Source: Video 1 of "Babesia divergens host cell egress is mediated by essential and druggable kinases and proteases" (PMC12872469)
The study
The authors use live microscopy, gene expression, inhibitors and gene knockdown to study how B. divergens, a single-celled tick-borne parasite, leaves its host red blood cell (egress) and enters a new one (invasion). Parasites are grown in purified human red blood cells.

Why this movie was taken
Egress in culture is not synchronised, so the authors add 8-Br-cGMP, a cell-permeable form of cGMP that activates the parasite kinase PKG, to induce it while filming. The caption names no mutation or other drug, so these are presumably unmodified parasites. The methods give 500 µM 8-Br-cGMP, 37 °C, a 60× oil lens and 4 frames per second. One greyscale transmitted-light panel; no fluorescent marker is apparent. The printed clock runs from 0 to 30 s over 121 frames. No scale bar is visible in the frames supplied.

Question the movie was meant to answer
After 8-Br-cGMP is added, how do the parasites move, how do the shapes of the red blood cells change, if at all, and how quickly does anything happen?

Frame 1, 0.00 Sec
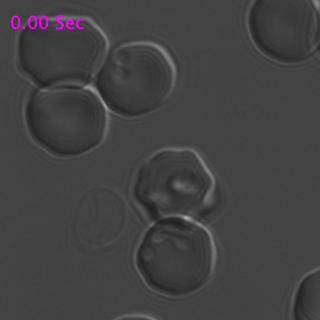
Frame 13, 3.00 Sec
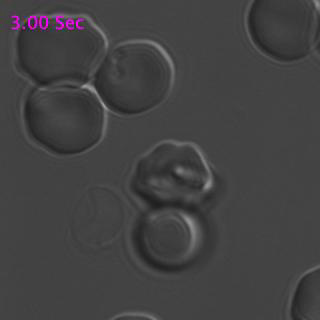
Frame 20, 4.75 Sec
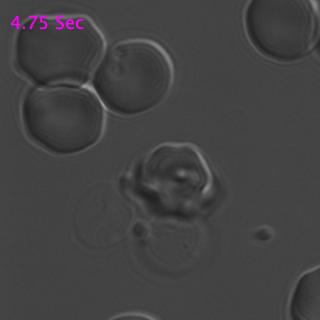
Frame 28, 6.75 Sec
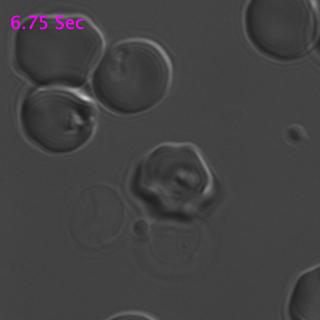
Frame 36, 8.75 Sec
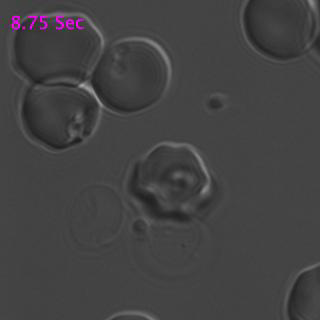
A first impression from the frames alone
The host notches and rounds before it loses most haemoglobin, and pales before any merozoite is free. Seen: the outline narrows and notches at about 2.5-2.75 s, becomes a small circle with a thick dark rim by 3 s, pales between 3 and 4 s, and the first bodies come free at about 4.25 s. A mechanical tear made by an exiting parasite should release haemoglobin at or after exit, so this order suggests a separate earlier step. Inference: parasite secretions may loosen the spectrin skeleton or make the membrane leaky, the cell swells toward a sphere, and motility then completes exit. Lifting or tipping of the cell could mimic some of the rounding, and an early small hole is not excluded.

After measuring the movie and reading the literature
Red cell balls up before parasites break out
Within half a second an infected red cell puckers and snaps into a ball, then fades over about two seconds while parasites push out; the source paper already reports this order and shows, with a drug that stops parasite movement, that the membrane can open without any parasite leaving.

The first reader noticed that the infected red cell deforms and rounds before it pales, and pales before a parasite is free. In this one event the pixels agree, with a qualification. The outline is steady until about 2.25 s, notched at 2.75 s, and a small ball at 3.0 s. Neighbours stay in focus, drift is small and no frame repeats. The dark rim, a rough and focus-dependent stand-in for haemoglobin, fades with a time constant of about 1 s while an unlysed neighbour is flat. A parasite is detached at 4.25 s, after roughly three quarters of the rim signal has gone. But bodies already lie at the rim at 3.25 s and bulge at 3.5 s, when only a fifth to a third has gone. This cell alone therefore cannot exclude leakage at the exit sites.

Other movies help. All 4 further cells examined under 8-Br-cGMP round and fade; in 3 of the 4, rounding clearly comes before most fading, and in 3 of the 4 parasites are clearly still inside. The key test is cytochalasin D, which blocks motility: in the one filmed cell, dye fills the interior within 1-2 s with all parasites trapped. That shows permeabilization without exit, but the frames are too slow to say whether rounding came before the leak. Two saponin-treated cells also round as they pale.

What is seen is rounding, fading and dye entry. What is untested is the cause of the shape: osmotic swelling is likeliest, skeleton loosening may contribute, and neither volume nor spectrin was measured.

The source paper already has this. Its Fig. 1b appears to show the same cell, with rounding marked as associated with permeabilization; the text says permeabilization probably causes rounding and uses cytochalasin D to separate lysis from escape. Extended Data Fig. 5 draws secreted lytic factors opening the membrane. The nearest earlier paper opened, PMC6148197, described loss of optical density in B. divergens egress and speculated on haemoglobin release; malaria has a slower poration step.

One weak lead remains. Two ASP3-knockdown cells faded with time constants of about 13 and 4 s, against 1.0 s in one untreated and 0.8 s in one ASP2-knockdown cell. The control cell in that movie was unstable, the traces rebounded, and the tracked minimum left the rim. Slow fading is visible by eye and in the paper's own Fig. 4f, but its rate and meaning stay a hypothesis.

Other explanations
These overlap and need not sum to 100%. (1) Tear by an exiting parasite is the cause of leakage generally: about 7%. For: bodies at the rim with about 80% of the rim signal left in the main cell, so in this one cell it is not excluded. Against: 3 cells in which lysis occurs with parasites inside. (2) Tipping, lifting or focus as the whole cause: under 10%. For: the rim contrast flips sign, so height or thickness changed, and some lifting is likely. Against: neighbours steady, the cell stays round while fading, other cells alike. (3) Skeletal loosening or contraction before any leak: about 25% as a contributor. For: reduced radius; the ASP3 cells are round well before they fade. Against: saponin, without an added egress signal, also gives rounding with paling, though not clearly rounding first. No skeleton marker. (4) Paling as an optical effect of sphering: probably part of the 2.75-3.0 s change; unlikely later, since the rim fades nearly to background while the outline stays round.

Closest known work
PMC12872469 (opened): same movie, same order, same explanation; only the fading curve is added here. PMC6148197 (opened in passages): nearest earlier B. divergens work; parasites touch the membrane from within, the cell loses its tensed spherical shape, size and optical density during and after egress, and haemoglobin release is speculated. It differs: slower frames and no separate permeabilization step in the passages read; loss of spherical shape is opposite to the rounding here, though it may describe a later stage. PMC3564835 (opened in passages): P. falciparum membrane poration before rupture, with a vacuole and over minutes. Abstract only: PMC5824807, PMC10325081, PMC5928414. PMC10002801 (preprint of the source) not opened. Nothing in the finding as written is left as new; only the ASP3 fading rate is possibly unreported.

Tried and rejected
Circle fits after frame 16 failed at low contrast (frame 17 jumped to the neighbouring cell), and the neighbour circle fit slid to other cells or diverged. Fixed-spot interior brightness rejected because the cell moves and acts as a lens. Whole-panel dye percentiles replaced by an in-cell spot. Greyscale spread in Video 4 fell from 40 to 19, then rose to 28 as neighbours entered the box, so it is not used. Volume from diameter not attempted: no scale bar and an edge ambiguous by several pixels. Video 6 neighbour control unusable. My earlier wording that saponin cells round before they pale was too strong: the frames show rounding with paling.

